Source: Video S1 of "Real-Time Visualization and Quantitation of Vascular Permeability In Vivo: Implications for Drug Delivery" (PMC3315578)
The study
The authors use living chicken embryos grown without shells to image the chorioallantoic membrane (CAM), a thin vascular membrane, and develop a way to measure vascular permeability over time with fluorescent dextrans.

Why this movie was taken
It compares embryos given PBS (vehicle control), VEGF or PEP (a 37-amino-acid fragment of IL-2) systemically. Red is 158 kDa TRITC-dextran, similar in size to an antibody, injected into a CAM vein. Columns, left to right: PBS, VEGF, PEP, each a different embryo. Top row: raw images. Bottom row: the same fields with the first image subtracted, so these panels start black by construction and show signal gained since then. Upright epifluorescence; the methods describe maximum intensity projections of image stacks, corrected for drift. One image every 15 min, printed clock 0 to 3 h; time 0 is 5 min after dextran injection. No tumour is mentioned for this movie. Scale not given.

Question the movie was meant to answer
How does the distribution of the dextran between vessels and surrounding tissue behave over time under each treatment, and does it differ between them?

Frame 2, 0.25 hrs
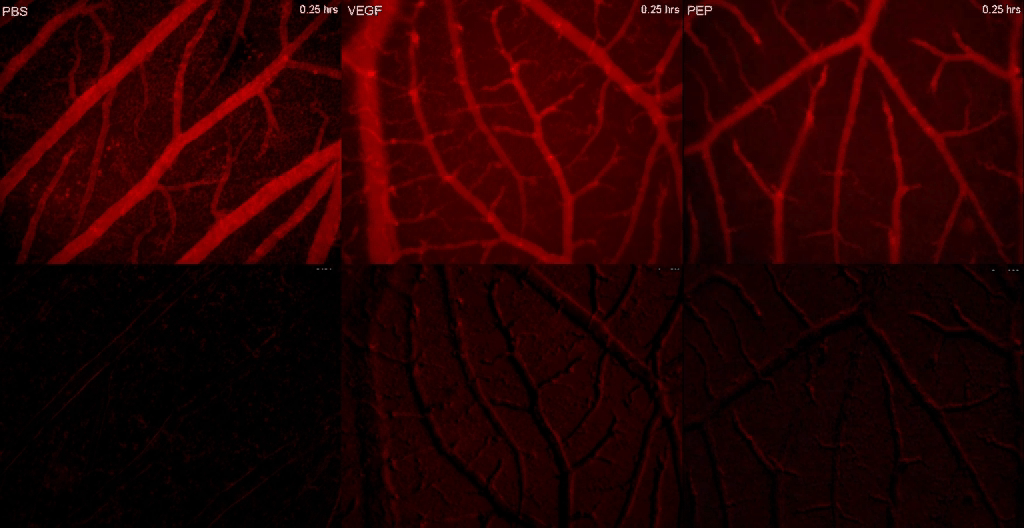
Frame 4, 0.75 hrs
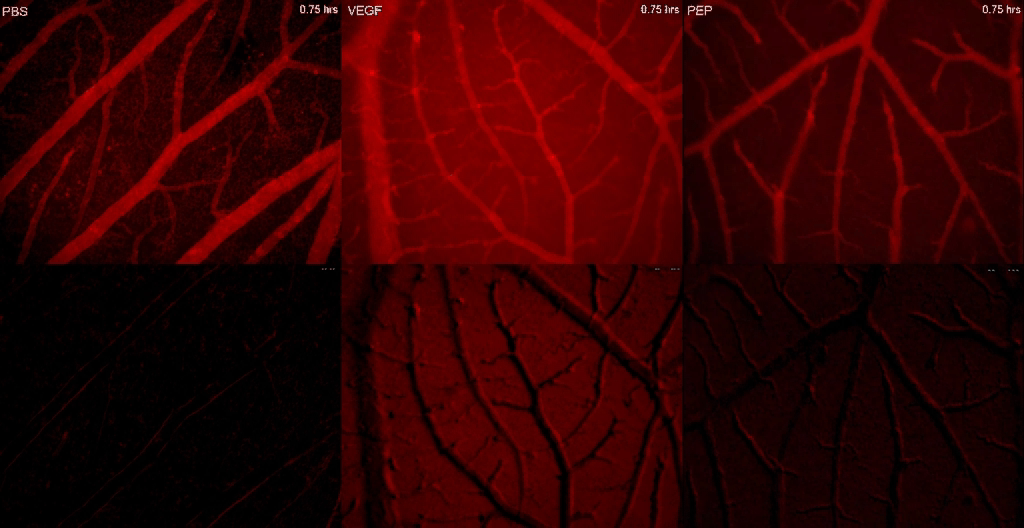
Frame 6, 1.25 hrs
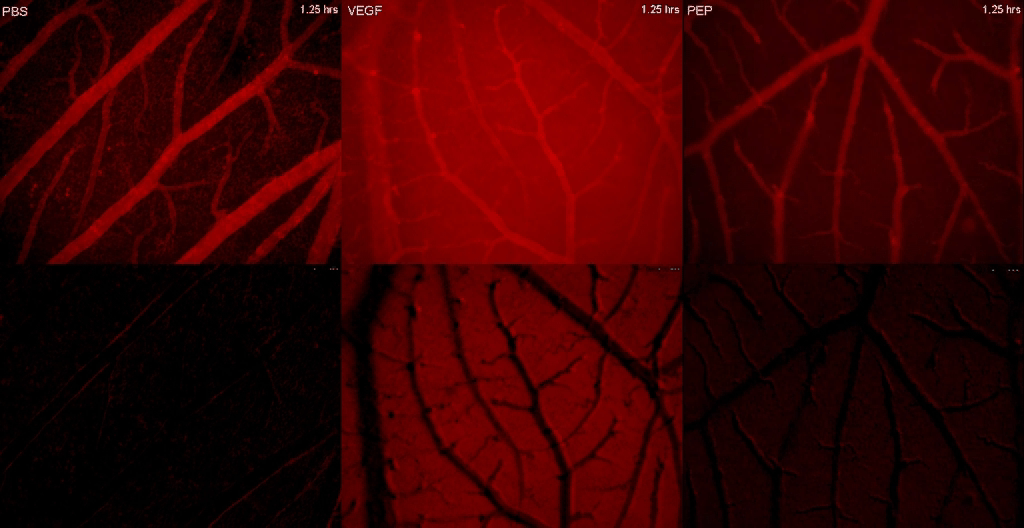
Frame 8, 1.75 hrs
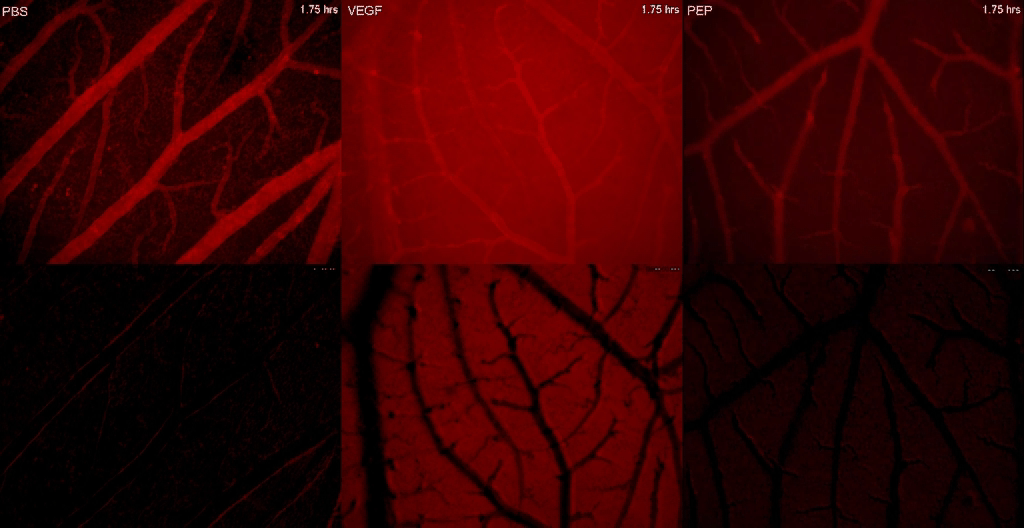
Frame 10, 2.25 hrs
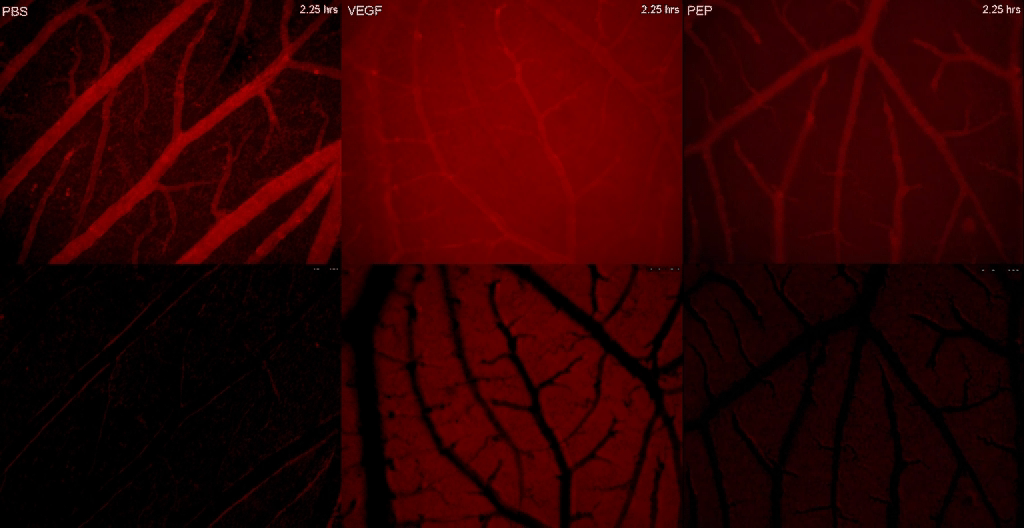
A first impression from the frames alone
PEP stromal gain holds while the plasma feeding it empties, suggesting a hidden extravascular pool. Seen: the PEP tissue gains most of its glow by 0.25 h and then stays nearly flat, while trunk contrast falls to about a third by 3 h. Inference: if capillary plasma made up most of this glow, it should have dimmed with the trunks, as the specks in the PBS embryo largely do with theirs. Its persistence suggests that much of it is already outside the vessels, or that new leak is replacing a falling capillary signal. The first-frame subtraction would then underestimate PEP leak, because loss of capillary tracer cancels stromal gain. This weakens the capillary-filling reading in the notes.

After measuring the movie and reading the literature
Tissue glow holds as vessel dye fades
In one PEP-treated chick membrane, the glow between vessels held while dye in the vessels faded, and in all 69 patches measured part of that late glow did not follow the blood, which fits leaked dye, although what caused the sudden early rise was not established.

The decisive tests, a flush or a second plasma marker with PEP, cannot be run on this file. What follows is from one PEP embryo.

Seen: tissue between vessels rises from 26 to 46 grey levels by 0.25 h, then to 55 by 3 h, while trunk contrast falls to a third. All 69 tissue tiles are brighter at 3 h than at 0.25 h, and all rise within frames 2-6 and within 8-13, on either side of a shared dip that looks instrumental. The first reader's observation stands, with two corrections: the plateau is a slow rise, and contrast overstates plasma loss, since absolute trunk brightness falls only to 0.76 of its start.

Is part of the late glow outside plasma? I gave plasma every grey level present at 0.25 h and let it fade with the trunks. A residue remains at 3 h in 69 of 69 tiles: 71% of the signal using contrast, 44% using absolute brightness. It also remains in 69 of 69 if the early step is treated as a display offset. PBS gives no residue at 3 h (30-31 of 58 tiles positive) and VEGF gives one in 57 of 57. Leaked dextran is the simplest cause, but this is inference: fluid under the membrane, free dye, or slow drift in display would not be told apart. I do not claim that most of the glow is outside, because that fails with absolute brightness (2 of 69).

Two results count against the stronger reading. The fit assigns about 35 levels to a plasma-following part, more than all the tissue light at 0 h, so much of the sudden early step may be capillary filling. And leak per plasma exposure is steady in PEP but not in VEGF. The late data therefore argue against an all-capillary signal at 3 h, not against capillary filling at 0.25 h. Figure 2B shows only about a quarter of the group gain at 15 min, so the step itself is unusual.

First-frame subtraction must understate leak if frame 1 contains plasma light. Here the understatement at 3 h could be anything from none to about 60% (29 against 29-47).

The pattern is not special to PEP: tissue away from tumours does it in 56 of 56 tiles of S2 and 43 of 43 of S3.

The paper already reports vessel dimming with tissue gain as leak, without a plasma correction that I could find. Separating the two compartments is established (PMC4368817). What is left is a modest caution about how Figure 2 is measured.

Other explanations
1. Capillary plasma only. For the first step: field-wide, and the fit finds a large plasma-following term. Against for the late signal: needs capillary volume to rise just as plasma falls; residue positive in 69/69 tiles. Likelihood: 35% for most of the 0.25 h step, 5% for the whole late signal.
2. Camera offset, exposure or display change. For: one near-even additive step; a shared dip at 1.5 h; Figure 2A shows a different PEP embryo brightening abruptly, vessels included, at 180 min, and by eye its PBS trunks dim more than in the movie. Against: PBS has no step; a residue stays in 69/69 tiles if that step is removed as an offset. A slow drift of offset together with a falling gain is not excluded. Likelihood: 20% for most of the step, 7% for the whole late residue.
3. Out-of-focus light from vessels. It should fade with them; no dependence on distance from trunks beyond vignetting, edges stay sharp. 5%.
4. Outside vessels but not in stroma (fluid beneath the membrane), or cleaved or free dye. The featureless glow fits; nothing here separates it. 15%, counted within the 85% non-plasma pool.
5. Trunk contrast exaggerates plasma loss. Largely true: absolute brightness falls to 0.68-0.76, not 0.33. It reduces the size of the residue but does not remove it.

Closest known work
PMC4368817 (opened), nearest: in mouse skin after masking large vessels, tissue dextran signal is written as intravascular plus extravascular, and leak is the excess over a falling clearance line. Same principle; differs in species, trigger (electroporation), time (40 min) and use of a model. Left as new: only its application to this PEP movie, with a range for the bias.
PMC4625159 (opened): CAM with PEP and PEP fusions; dextran leak over 8 h with near-total loss from vessels, and subtraction of the 0 min image. Same seen pattern, in tumours; no plasma correction in passages read.
PMC6048163 (opened): VEGFA leak and vessel types; not close.
PMC10344470 (opened by keyword; only references returned, so abstract only): kinetic modelling of capillary leak.
PMC3315578: the source. Classical permeability formulae with a plasma-clearance term are from memory and unchecked.

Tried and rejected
- My first draft said the late glow was mostly not plasma. Dropped: 69/69 tiles by contrast but 2/69 by absolute brightness.
- PBS as proof that tissue follows plasma: weak; trunks fall only to 0.83 and correlation is 0.51. It serves only as a zero-residue control.
- PBS specks: early-bright pixels drop to 0.21, inflated by selection; not used.
- PEP early and late gain maps: correlation -0.07, so they give no support for one shared source.
- S2 green as a non-leaking plasma tracer: fades strongly and first rises in 46/56 tiles; direction only. S3 green clipped.
- Steady leak from 0 h: poor fit (rms 3.2-3.7), so the first step needs something else.
- Steady permeability as a rule: fails in VEGF.
- Fit intervals assume independent residuals and are too narrow given collinear terms and the 1.5 h dip.

